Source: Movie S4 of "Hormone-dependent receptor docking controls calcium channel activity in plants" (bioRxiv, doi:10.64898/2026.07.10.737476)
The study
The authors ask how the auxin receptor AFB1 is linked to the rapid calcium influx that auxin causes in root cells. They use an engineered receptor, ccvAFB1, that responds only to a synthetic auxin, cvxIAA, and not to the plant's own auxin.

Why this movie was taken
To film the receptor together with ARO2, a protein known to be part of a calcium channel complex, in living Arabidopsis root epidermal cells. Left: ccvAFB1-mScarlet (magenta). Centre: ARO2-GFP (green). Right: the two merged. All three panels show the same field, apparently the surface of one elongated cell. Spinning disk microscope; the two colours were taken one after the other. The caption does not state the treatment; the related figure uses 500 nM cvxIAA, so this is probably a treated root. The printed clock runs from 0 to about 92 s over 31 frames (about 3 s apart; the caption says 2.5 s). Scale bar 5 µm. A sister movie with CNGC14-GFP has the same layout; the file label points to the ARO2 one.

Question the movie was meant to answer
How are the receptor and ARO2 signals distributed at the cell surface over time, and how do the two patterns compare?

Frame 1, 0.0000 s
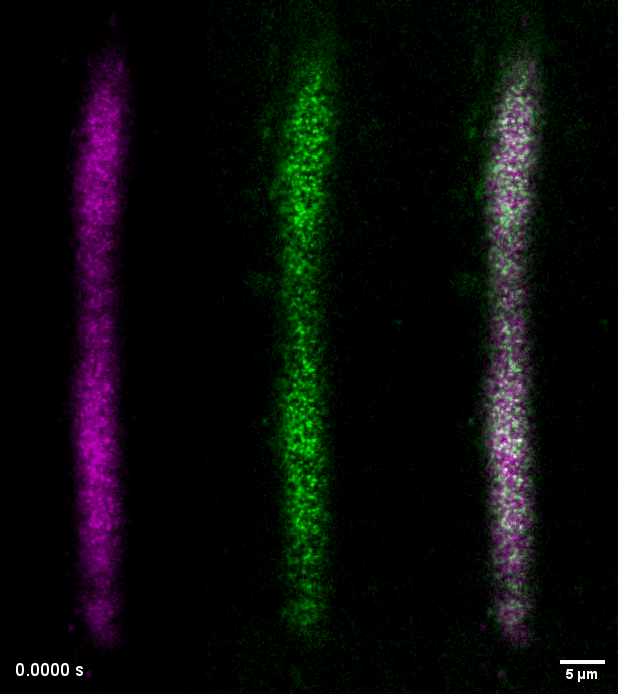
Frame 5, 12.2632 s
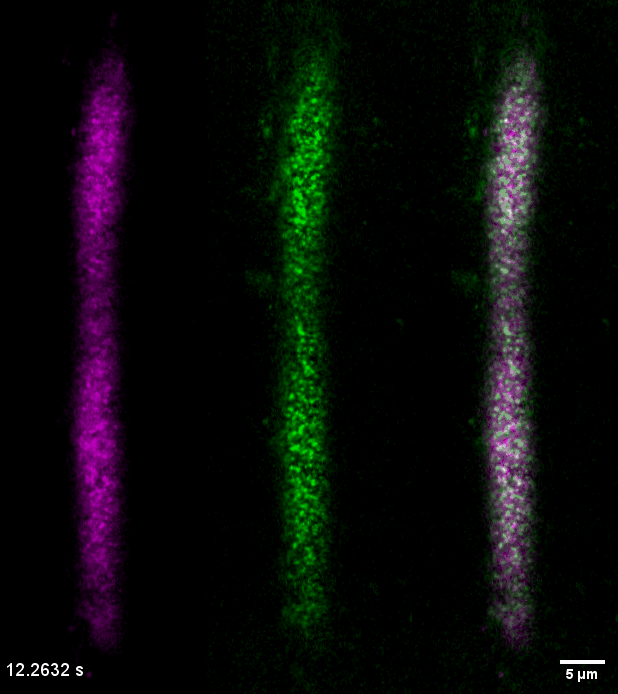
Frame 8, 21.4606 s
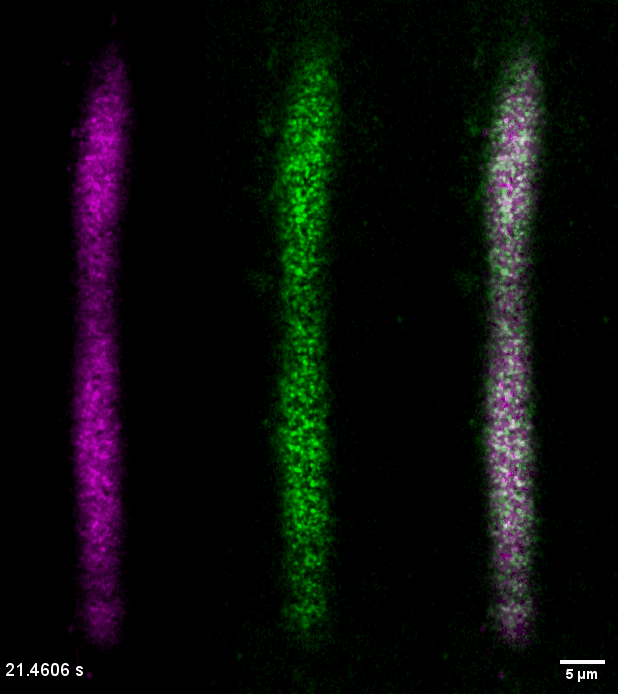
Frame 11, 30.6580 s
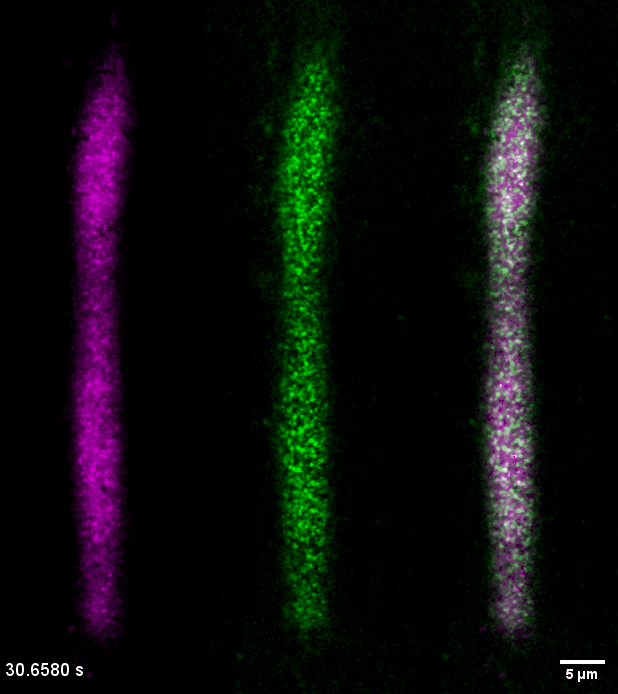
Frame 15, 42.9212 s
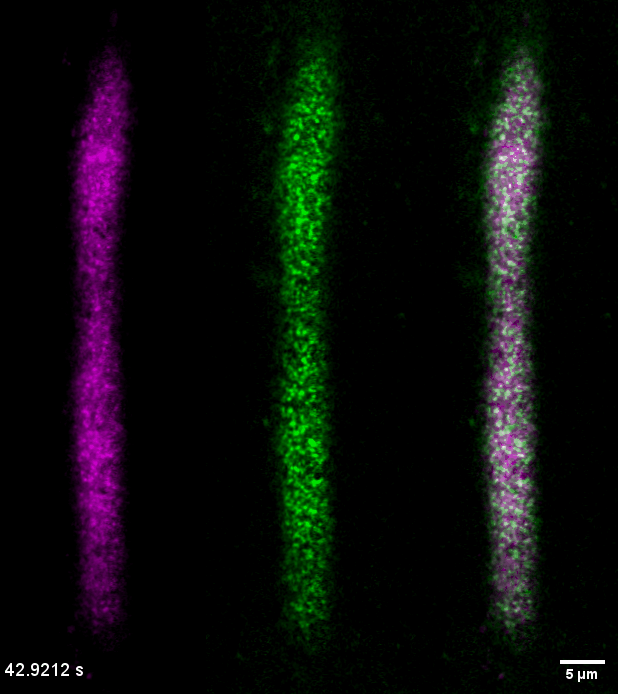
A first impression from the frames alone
ARO2 sites differ in receptor content independently of their ARO2 brightness. Frames: some ordinary ARO2 puncta keep a sharp receptor focus for tens of seconds, while bright, lasting ARO2 groups have only a modest or no receptor excess. Leakage or a simple thickness effect should scale with ARO2 brightness or affect neighbours alike. Inference: channel assemblies may exist in receptor-bearing and receptor-free states, perhaps differing in CNGC subunit, occupancy or activity. That would be a functional distinction among membrane calcium sites.

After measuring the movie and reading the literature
Receptor levels vary between channel sites, without two classes
In the one cell filmed, 81 lasting ARO2 spots carry unequal amounts of auxin receptor, roughly threefold apart between some equally bright neighbours, but the amounts form one continuous spread that rises with ARO2 brightness and mostly shifts within about a minute, so there is no evidence here for separate receptor-bearing and receptor-free channel states.

Limits first: the tests that would settle this (untreated roots filmed in two colours, many cells, CNGC14 in a third colour, a calcium sensor at the same sites) cannot be run on the available movies. One cell was measured. The reproducibility test that could be run came out against the two-state reading.

With the synthetic auxin, the engineered receptor leaves the cytoplasm and docks at membrane spots of the CNGC14-ARO calcium channel complex. The first reader saw that some lasting ARO2 spots hold a sharp receptor focus while other bright ones hold little, and proposed receptor-bearing and receptor-free channel states.

The contrast is there. Just below mid-cell one spot keeps a receptor excess of 0.42-0.49, while two equally bright spots 1-2 µm away average 0.17 and 0.13. The spread exceeds photon noise and is about a third wider than on the same tracks moved along the cell (0.070 vs 0.052±0.005).

The rest does not hold. Receptor content is not independent of ARO2 (Spearman 0.34-0.49), and the brightest fifth of sites have the most receptor. Of 81 tracked sites, 0 are receptor-poor in all three blocks; two classes fit no better than one. Early ratio barely predicts late ratio: 0.23 (-0.005 to 0.45), shifted tracks 0.18±0.15; no setting gave p below 0.08.

Three results lean the other way. Ten of 81 sites stay receptor-rich throughout, against 5.0 expected. Untracked site residuals keep 0.20 correlation at 77 s, off-site 0.07. One filter setting gave better-than-null early-mid agreement. Graded, partly lasting differences therefore remain open.

In the sister movie, where the partner is apparently CNGC14, the spread is no smaller: 0.54-0.85 in 4 of 4 cells against 0.41-0.49, though it exceeds the null clearly in only 2 of 4. If presence or absence of CNGC14 made the ARO2 spread, it should shrink there. Pixel size and noise differ, so this comparison is qualitative.

The likeliest account is a single population of sites with docking turnover and a patchy cytoplasmic receptor layer added. A dark hole beside one receptor-poor site and holes in mock cells fit it. The cause itself is untested.

The source paper reports colocalisation, shows unequal kymograph streaks, draws bound and unbound channels and shows that the CNGC6 helix does not bind; no per-site ratios were found in it. Mixed CNGC composition is expected and partial nanodomain overlap is known. What is new is a modest measured spread.

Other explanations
1. Two stable states, receptor-bearing and receptor-free (first reader). For: excess variance; a few extreme sites (y341 is about 3.4 SD above the mean); CNGC6 helix does not bind AFB1 (Fig. 4F), so ARO2 sites without CNGC14 are plausible. Against: 0 of 81 receptor-free, BIC tied or for one class, weak persistence; an idealised simulation of 20, 30 or 50% receptor-free sites was detected in every run (assumes Gaussian noise and resolved sites, so it overstates power). About 0.07.
2. Graded real differences in subunit make-up or occupancy as the main cause. For: excess SD, variance rising with ARO2, 10 of 81 lasting receptor-rich sites. Against: tracked early-late agreement not above null. About 0.2.
3. Pure shot noise: excluded by odd/even correlation.
4. Bleed-through or misregistration: bleed-through would give a fixed ratio; registration peaks at 0,0; mock cells have green foci with smooth magenta. Sequential capture lag is at most about half a frame. About 0.01.
5. Focus and membrane relief: receptor panel mean moves 15.8-28.9, green 24-33; this contributes to the best explanation but was not separated from it.

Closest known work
Nearest: source preprint 10.64898/2026.07.10.737476 (opened): same pair and cells, reports colocalisation and models bound and unbound channels; what is left as new is only the measured per-site spread in one cell.
PMC7830781 (opened): review; BiFC suggests CNGC6/9/14 interact in varied heterotetramers, so mixed sites are expected; no AFB1 and no imaging of sites.
PMC9958960 (opened): STORM of plant receptors and remorin, partial overlap, FLS2 and P2K1 mostly in distinct nanodomains; the same kind of incomplete overlap in other proteins.
PMC10414970 (opened): AUX1-AFB1-CNGC14 and root pH; keyword search found no passage on membrane foci.
PMC7410848, PMC12019552 (abstracts only): auxin-induced TMK1/ROP6 nanoclusters; signal-dependent effector composition of ROP6 nanodomains.
No paper was found on per-site receptor/ARO2 ratios.

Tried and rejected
Fixed-position site analysis: high odd/even agreement only excludes shot noise, since adjacent frames share slow texture. Its block-to-block residual correlations (0.41-0.57) looked supportive until shifted tracks gave similar values for tracked sites. Covariates (local background, edge distance) did not remove the excess SD. Filter scale and unnormalised contrast did not change the verdict. In the sister movie two single adjacent-block comparisons beat their null (mid2 mid-late, right2 early-mid), with no pattern across cells; BIC favoured two classes slightly in 2 of 4 cells (-0.3, -2.3) and one class in 2 (+12, +14). The merged panel was not measured: flat patches suggest palette compression.

